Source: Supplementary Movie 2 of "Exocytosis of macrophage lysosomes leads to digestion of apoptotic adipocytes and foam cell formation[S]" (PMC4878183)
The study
The authors ask how macrophages deal with dead fat cells (adipocytes), which can be far too large to be engulfed whole. They use a culture model in which macrophages are placed with adipocytes killed by UV light or TNF-α.

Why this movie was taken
It is live ratiometric pH imaging at 37°C. The adipocyte was labelled beforehand with two dyes, CypHer 5E (pH-sensitive) and Alexa488 (pH-insensitive). The ratio of the two is shown as a colour-coded pH map, only where Alexa488 signal is present, over a grey transmitted-light image. The coloured cell is the labelled adipocyte, probably an apoptotic 3T3 L1 cell; the macrophages, probably the mouse line J774, carry no dye of their own. Single panel, 19 frames. The colour key, frame interval and scale are not given.

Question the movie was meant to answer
What is the pH of adipocyte material where macrophages touch it, and does it change over time?

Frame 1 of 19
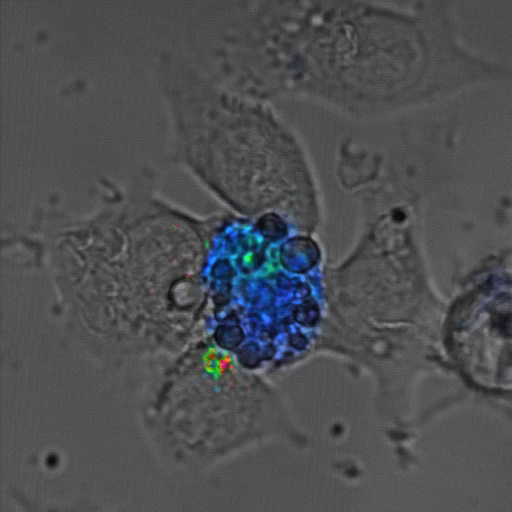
A dead adipocyte, packed with round lipid droplets, sits among at least four spread macrophages that press against it like a small version of the crown-like structures seen around dead fat cells in obese adipose tissue. Macrophages normally swallow a corpse and digest it in acidic lysosomes, whose enzymes, including lysosomal acid lipase, need low pH. A corpse too large to engulf poses a problem: the macrophages could bite off pieces, or deliver lysosomal contents and pump protons into a sealed contact zone outside themselves. CypHer 5E brightens in acid while Alexa488 does not, so their ratio reports the pH around labelled adipocyte material wherever it ends up.

At this point the corpse is still largely intact, and most of it reads at one end of the ratio scale, presumably near neutral. An interior patch toward the upper macrophage has a shifted ratio, perhaps mildly acidic. The strongest shift, probably the most acidic, is in a small cluster where the lower macrophage meets the corpse. Sparse specks over the left macrophage may be ingested fragments, though dim signal makes ratios noisy. The cluster could be an internalised bite or an acidified extracellular pocket; one optical view cannot separate these.

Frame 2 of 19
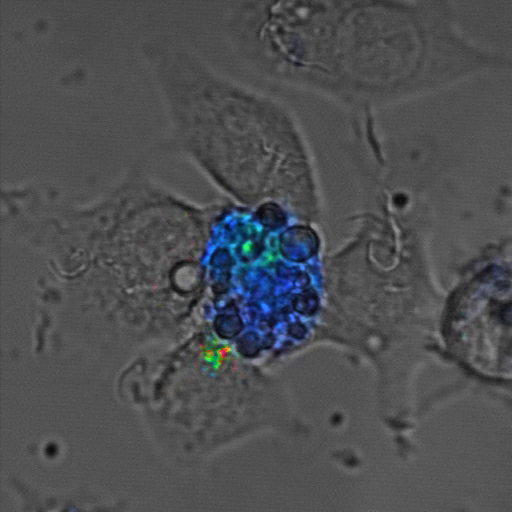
The macrophages stay active around a corpse that hardly changes: the adipocyte's droplets keep their arrangement, and its interior patch of shifted ratio persists in the same place among them, so that patch is unlikely to be pixel noise. The whole field has shifted together, so this is drift rather than the corpse being dragged.

The strongly shifted cluster stays at the lower macrophage's contact, but its fine pattern has changed from a loose ring to a more irregular clump. If this end of the scale is acidic, low pH is being maintained there, probably by proton-pumping V-ATPase working against leak and buffering. The rearrangement hints at small, mobile compartments, though a remodelling extracellular pocket or noisy ratios could look similar.

Curved membrane ruffles have appeared or moved on the left, right and lower macrophages, showing actin-driven surface activity. Many lie away from the corpse, so they are not evidence of bites being taken.

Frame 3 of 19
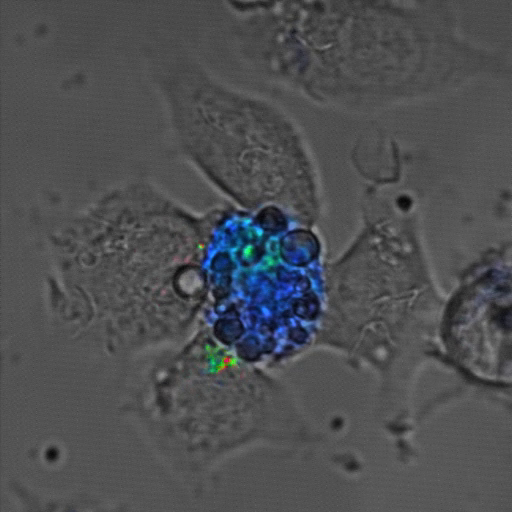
The lower macrophage keeps its low-pH site going at the contact with the corpse, but the site has begun to shrink. The most shifted focus, presumably the most acidic, persists in nearly the same place beside the adipocyte edge, while the shifted spots on the cluster's far side have faded to intermediate ratios, and the cluster's area is down by about a fifth. A focus that lasts across frames argues for a real, maintained compartment, while the fading spots could be mobile vesicles leaving the imaged plane, a pocket losing protons or ratio noise. There is no sign of spreading acidification.

At the left macrophage's border with the corpse, a tiny strongly shifted speck is now distinct. It may be a small bite or a second acidic contact, but one frame cannot establish either.

The macrophages' ruffles have been almost wholly replaced, including a new curved one on the upper cell, so actin remodels faster than the frame interval. The corpse's droplets and interior patch are unchanged, as expected of a passive target.

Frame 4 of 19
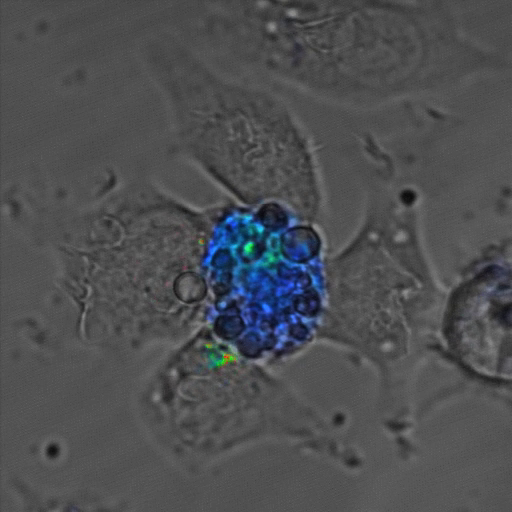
The lower macrophage is losing strongly shifted material from its contact with the corpse. The cluster has shrunk again, to about 60% of its area in the first frame, and very few extreme ratios remain, although the leading focus keeps its place beside the adipocyte edge and a few shifted pixels have reappeared at the cluster's far end. The cell may be closing or neutralising part of an acidic pocket, or moving small acidic vesicles out of the imaged plane. Work on macrophages digesting aggregated lipoprotein found that such extracellular pockets have a pH that fluctuates, probably because they open and close (PMC4813320), so a partial loss fits that picture too.

The speck at the left macrophage's border has also persisted, keeping its position relative to the corpse, which makes a real small acidic compartment more likely. It could still be either a bite or a contact pocket.

Beside it, a dye-free round body has slid along the corpse's edge and changed focus, against the drift. It is therefore not fixed in the corpse, and may be a loose lipid droplet or a macrophage vacuole.

Ruffles have again been replaced, including a new curved one on the lower macrophage, yet the corpse's droplets and interior patch are unchanged: surface activity is fast, dismantling slow.

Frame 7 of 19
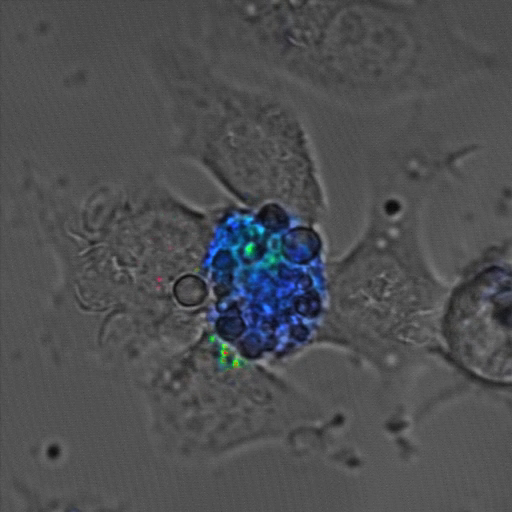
The lower macrophage keeps its low-pH site but reorganises it along the corpse's edge. What was a broad patch with one dominant focus now resolves into several discrete, strongly shifted spots. The group has also moved along the contact while the adipocyte's droplets have stayed put, so the acidic material is not fixed to the corpse. This favours small mobile compartments, probably phagosomes or lysosomes carrying adipocyte fragments, but separate extracellular pockets along a remodelling contact could look similar.

In the left macrophage, a tiny, extremely shifted speck inward of the round body recurs over the latest frames, clear of the corpse. It is probably an ingested fragment in an acidic vesicle, though its weak signal keeps that tentative. The speck at this cell's border has not held its position, which weakens my earlier case for a stable acidic contact there.

The corpse's droplets and interior patch barely change, so acidification remains local and there is no visible large-scale dismantling.

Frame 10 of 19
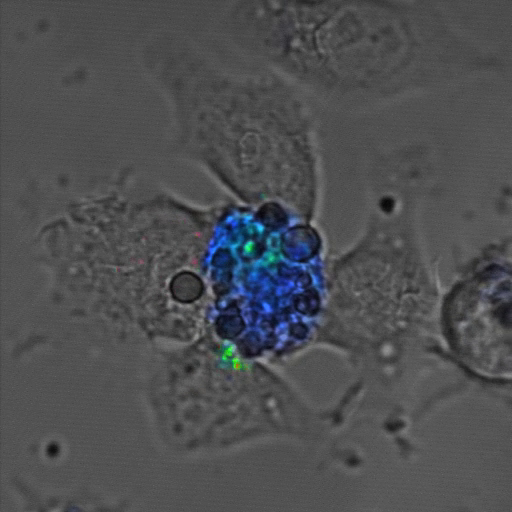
The lower macrophage maintains its acidic site without enlarging it, so proton delivery and loss there look roughly balanced. The outermost focus, at the end of the cluster away from the left macrophage, holds its place against the corpse throughout, while the others weaken and reappear. The cluster's earlier shift along the contact has not continued, so I would now read it as turnover around an anchored acidic compartment rather than steady transport. Such a compartment could be a sealed extracellular pocket or a docked phagosome.

Deeper in the same cell, a faint speck near the neutral end of the scale persists across these frames. It is probably a detached adipocyte fragment not yet acidified, which would mean some material is being bitten off. A moderately shifted speck also appears just inside the upper macrophage, perhaps another fragment.

The left macrophage's extreme speck inward of the round body has gone, and others appear elsewhere; they may be mobile vesicles, but noise is now harder to exclude. The corpse's interior patch and droplets remain unchanged.

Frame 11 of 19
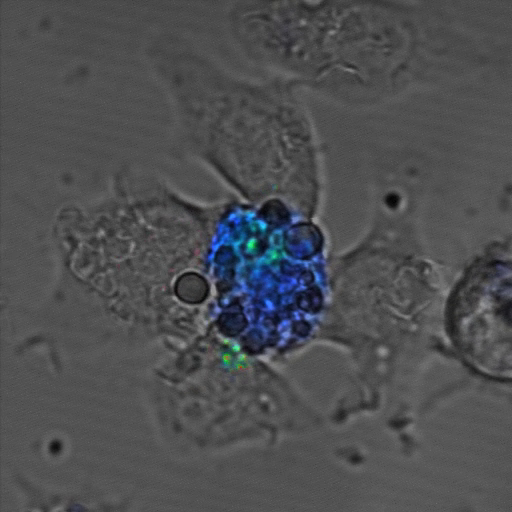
The lower macrophage has redistributed and partly lost the acidic material at its contact. The most extreme signal, concentrated in one outer focus before, now sits in two separated foci, with less shifted spots between them and the corpse, while the adipocyte's droplets hold their pattern and the site's strongest signal has fallen by about half. This weakens my earlier emphasis on one fixed compartment, but it does not decide what replaced it. Several small phagosomes could regroup this way, and so could a folded pocket outside the cell: macrophages digesting aggregated lipoprotein hold it in convoluted contact compartments with acid sub-regions, next to fully internalised acidic vesicles (PMC4813320).

The moderately shifted speck in the upper macrophage now lies farther from the corpse, after allowing for drift. If it is the same speck, the cell is probably carrying an ingested fragment inward. The faint, near-neutral speck in the lower cell persists, still apparently unacidified.

The left macrophage has drawn in its far margin and raised new ruffles, away from the corpse. The corpse's interior patch keeps its place without expanding, so acidification is not visibly spreading.

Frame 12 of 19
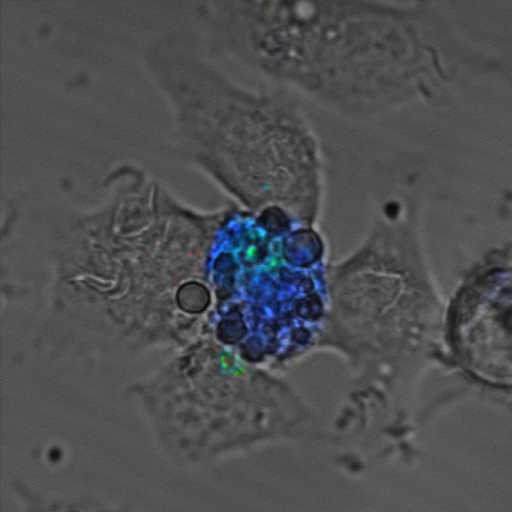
The upper macrophage appears to be carrying its small labelled speck inward: allowing for drift, the speck has moved farther from the corpse for a second interval running, with its ratio still only moderately shifted. Two steps in the same direction make an ingested fragment in a vesicle, perhaps hauled along microtubules, more likely than noise. It shows no clear further acidification on the way.

The lower macrophage has lost more signal from its acidic site. The spots nearest the corpse have weakened sharply, while the two foci inside the cell keep almost the same positions at weaker, milder ratios. The material touching the corpse has therefore been dispersed, neutralised or moved out of the imaged plane, and the material slightly inside the cell is what remains. That could be phagosomes left after a contact pocket opened, or the deeper folds of such a pocket. The faint, near-neutral speck deeper in that cell persists.

The left and right macrophages have raised new ruffles away from the corpse, whose droplets and interior patch keep their arrangement, so any removal so far is piecemeal.

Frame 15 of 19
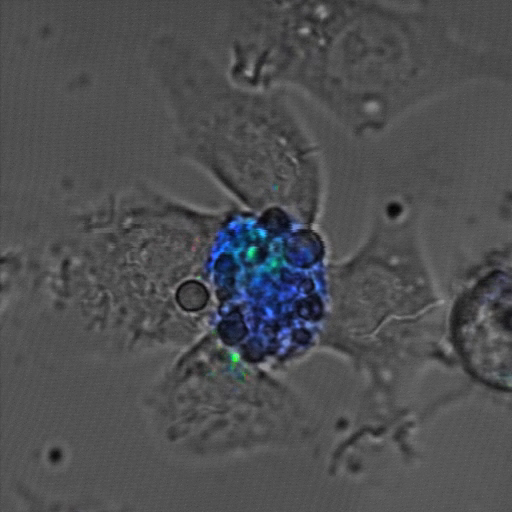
The lower macrophage briefly rebuilds labelled, strongly shifted material against the corpse, then loses most of it except one compact focus. The site strengthened over the two preceding frames, with a leading focus that slid along the adipocyte edge away from the left macrophage. In the latest step the deeper spots faded and the site's total signal fell by nearly half, while the focus stayed bright, so it survives the loss instead of collecting the rest. Its ratio is not the most extreme seen here. It may be a new bite or a narrowed contact pocket; macrophage pockets of this kind can open and close on lipoprotein aggregates (PMC4813320). The same cell has reshaped, leaving a sharper border with the left macrophage, so a change in height or focus may contribute.

The upper macrophage's speck has moved sideways without going farther from the corpse, so the inward transport I inferred has not continued. The lower cell's near-neutral speck also persists without clear acidification.

Farther away, the topmost macrophage has spread a broad, ruffled margin toward its neighbour. The corpse keeps its droplet pattern, but its interior patch has slowly become milder since the start, in step with a slight drift of the whole corpse toward the same end of the scale. That is probably CypHer 5E bleaching, although a slow pH change would look alike.

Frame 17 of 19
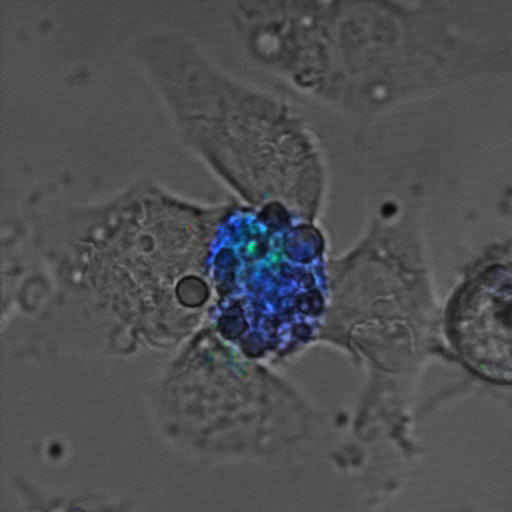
The lower macrophage shows one last sharp acidic focus, then almost all strongly shifted signal leaves the imaged contact. In the first of these frames a small spot with an extreme ratio lit up at the corpse's edge nearer the left macrophage, while the compact focus seen before was gone from its place. The earlier focus may have moved there and acidified, but the spot lies where a bright focus stood three frames before and where a faint spot was already visible, so two separate compartments fit as well. By the next frame the spot had vanished, leaving the weakest, mostly intermediate signal so far. Loss of the signal implies departure from focus or dispersal, since neutralisation alone would change the ratio without removing the Alexa488 label. A small acidified bite and a short-lived contact pocket both remain possible, and movement between the two dye exposures could exaggerate the extreme ratio.

The upper macrophage's speck has moved back toward the corpse over both steps, so my earlier inward delivery now looks like back-and-forth motion at best. The lower cell's near-neutral speck is no longer distinct.

The right macrophage has raised a large, curved ruffle resembling a macropinocytic cup, though no uptake is visible. The corpse's droplets and interior patch persist.

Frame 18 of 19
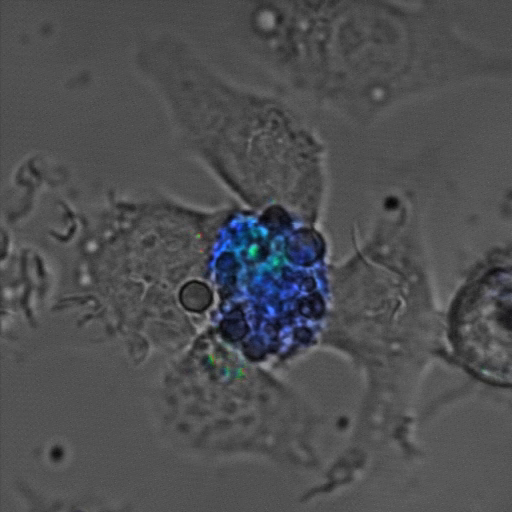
The lower macrophage regains a little acidic material beside the corpse. The diffuse remnant seen last frame has resolved into discrete, more strongly shifted groups slightly inside the cell, while signal along the adipocyte's edge has weakened. The site was therefore not wholly cleared, but the recovery is small: the labelled area is still only about a quarter of what it was at the start. The adipocyte's droplets have not rearranged, so the change is on the macrophage side and fits small phagosomes regrouping or returning to focus. Each group grades from low to extreme ratio in the same direction, so an offset between the two dye images probably exaggerates its acidity.

Two strongly shifted specks now lie in the left macrophage near the corpse, but they are too weak and brief to count as new bites.

The right macrophage's cup-like ruffle has gone without leaving an obvious large vacuole, so it probably collapsed. Tall ruffles have risen beyond the left macrophage, away from the corpse, whose interior patch persists.

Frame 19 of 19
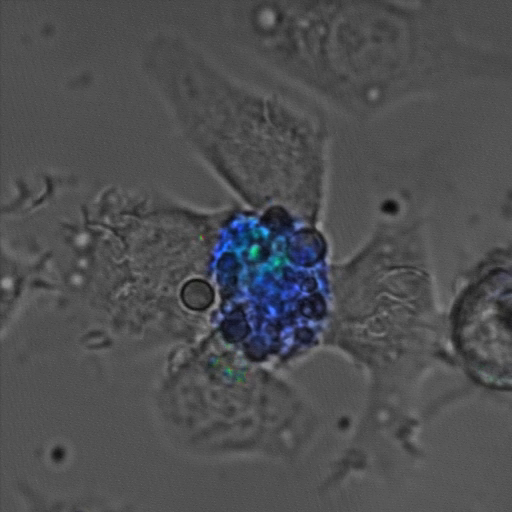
The lower macrophage ends the recording with only a weak remnant of its acidic site, at milder ratios. The group nearer the left macrophage has dimmed and lost its extreme ratios, while the other persists at mostly intermediate ones. Over the whole movie the site's labelled area has fallen by about 80%, in steps broken by partial recoveries around frames 10 and 14, and its extreme ratios are nearly all gone. The corpse's own label dimmed far less, by about a tenth, so bleaching alone is unlikely to explain the loss. Dispersal of the material, vesicles leaving focus or a pocket opening could, but a slow change of focus near this cell cannot be excluded.

In the left macrophage, one of the two specks has gone, but the other keeps its place relative to the corpse. I dismissed both as too brief; this one may be a small ingested fragment, though opposite ratios side by side suggest dye offset. The upper macrophage's speck has come back to the cell's border with the corpse and reads close to it. The left and right macrophages have again replaced their ruffles.

The corpse's droplets keep their arrangement, while its ratio has drifted slightly toward the presumed neutral end everywhere, the interior patch included. The macrophages thus acidify material locally at one main contact, unsteadily, without visibly acidifying or dismantling the whole adipocyte. Whether the acid lies in small phagosomes or a folded extracellular pocket remains unresolved; a membrane-impermeant tracer could help distinguish them.

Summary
Macrophages clear dead cells by acidifying what they take in, or by acidifying sealed spaces outside themselves when a target is too large. Here several macrophages press against one dead adipocyte, and the dye ratio reports pH around its labelled material. The frame interval is unknown, so times are frame numbers.

From frame 1, the lower macrophage holds strongly shifted, presumably acidic, material at its contact. The site shrinks to about 60% of its area by frame 4 and then splits into spots that move a short way along the contact. It partly recovers around frames 10 and 14, and fades between. At frame 15 most of it is lost except one compact focus; at frame 16 an extreme spot shows nearby, perhaps the same focus and perhaps another; by frame 17 almost nothing strong remains. Weak groups at frames 18 and 19 are the remnant, about a fifth of the starting area. Small phagosomes or a contact pocket that opens and closes could both give this. A speck in the upper macrophage moves away from the corpse over frames 10–13 and is back by frame 19. Macrophage ruffles are replaced between frames, while the corpse's droplets keep their arrangement, so no large-scale dismantling is visible.

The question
Partly answered. Adipocyte material at the lower macrophage's contact differs strongly in ratio from most of the corpse, most of all in frames 1–3. It is probably acidic, but without the colour key no pH value can be given. Another recording from this study, probably the live-adipocyte control, supports the direction: its labelled material at macrophage contacts stays near the corpse-like end throughout, if the scale is the same. The other macrophages' contacts here show only tiny specks or ratios like the corpse surface. The contact changes over time, with an overall decline broken by partial recoveries and a brief extreme spot at frame 16; there is no progressive acidification or spread. The whole corpse drifts slightly toward the presumed neutral end, probably from CypHer 5E bleaching, so part of the milder ratio may not be pH. The loss of labelled area is too large for that alone, as the corpse dims only about a tenth. Focus change, weak signal and dye misalignment may exaggerate the swings. The movie cannot tell an extracellular pocket from phagosomes; on aggregated lipoprotein, macrophages form both connected acidic pockets and internalised acidic vesicles (PMC4813320).

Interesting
1. Only one of several touching macrophages has a strong site. Contact alone may not trigger acidification; that cell may have engaged earlier or have more active lysosomes. The difference is clear here, its cause a guess. Many contacts could be scored with labelled macrophage lysosomes, with and without bafilomycin to block the V-ATPase.

2. The strong site fades in steps with partial rebounds. In the lipoprotein system, pH in macrophage contact pockets also fluctuates, probably because they open and close (PMC4813320), which might release digested material. The stepwise loss is measured, the link is a guess. A small impermeant tracer in the medium should enter at each drop if a pocket opens, and z-stacks would show vesicles leaving focus.

3. The corpse's interior patch keeps its place from frame 1 to 19, but its ratio slowly becomes milder together with the rest of the corpse. It could be an adipocyte compartment that stays mildly acidic, uneven dye labelling, or a macrophage process above or below. Its persistence is certain, its meaning is not. Macrophage-free corpses, which would also show bleaching, z-stacks and clamping pH with nigericin would separate these.

4. A dye-free round body between the left macrophage and the corpse slid along the edge by frame 4, then stayed nearby. It may be a released lipid droplet awaiting uptake, or a macrophage vacuole. I have low confidence in either; a neutral-lipid dye with a macrophage membrane marker would tell.

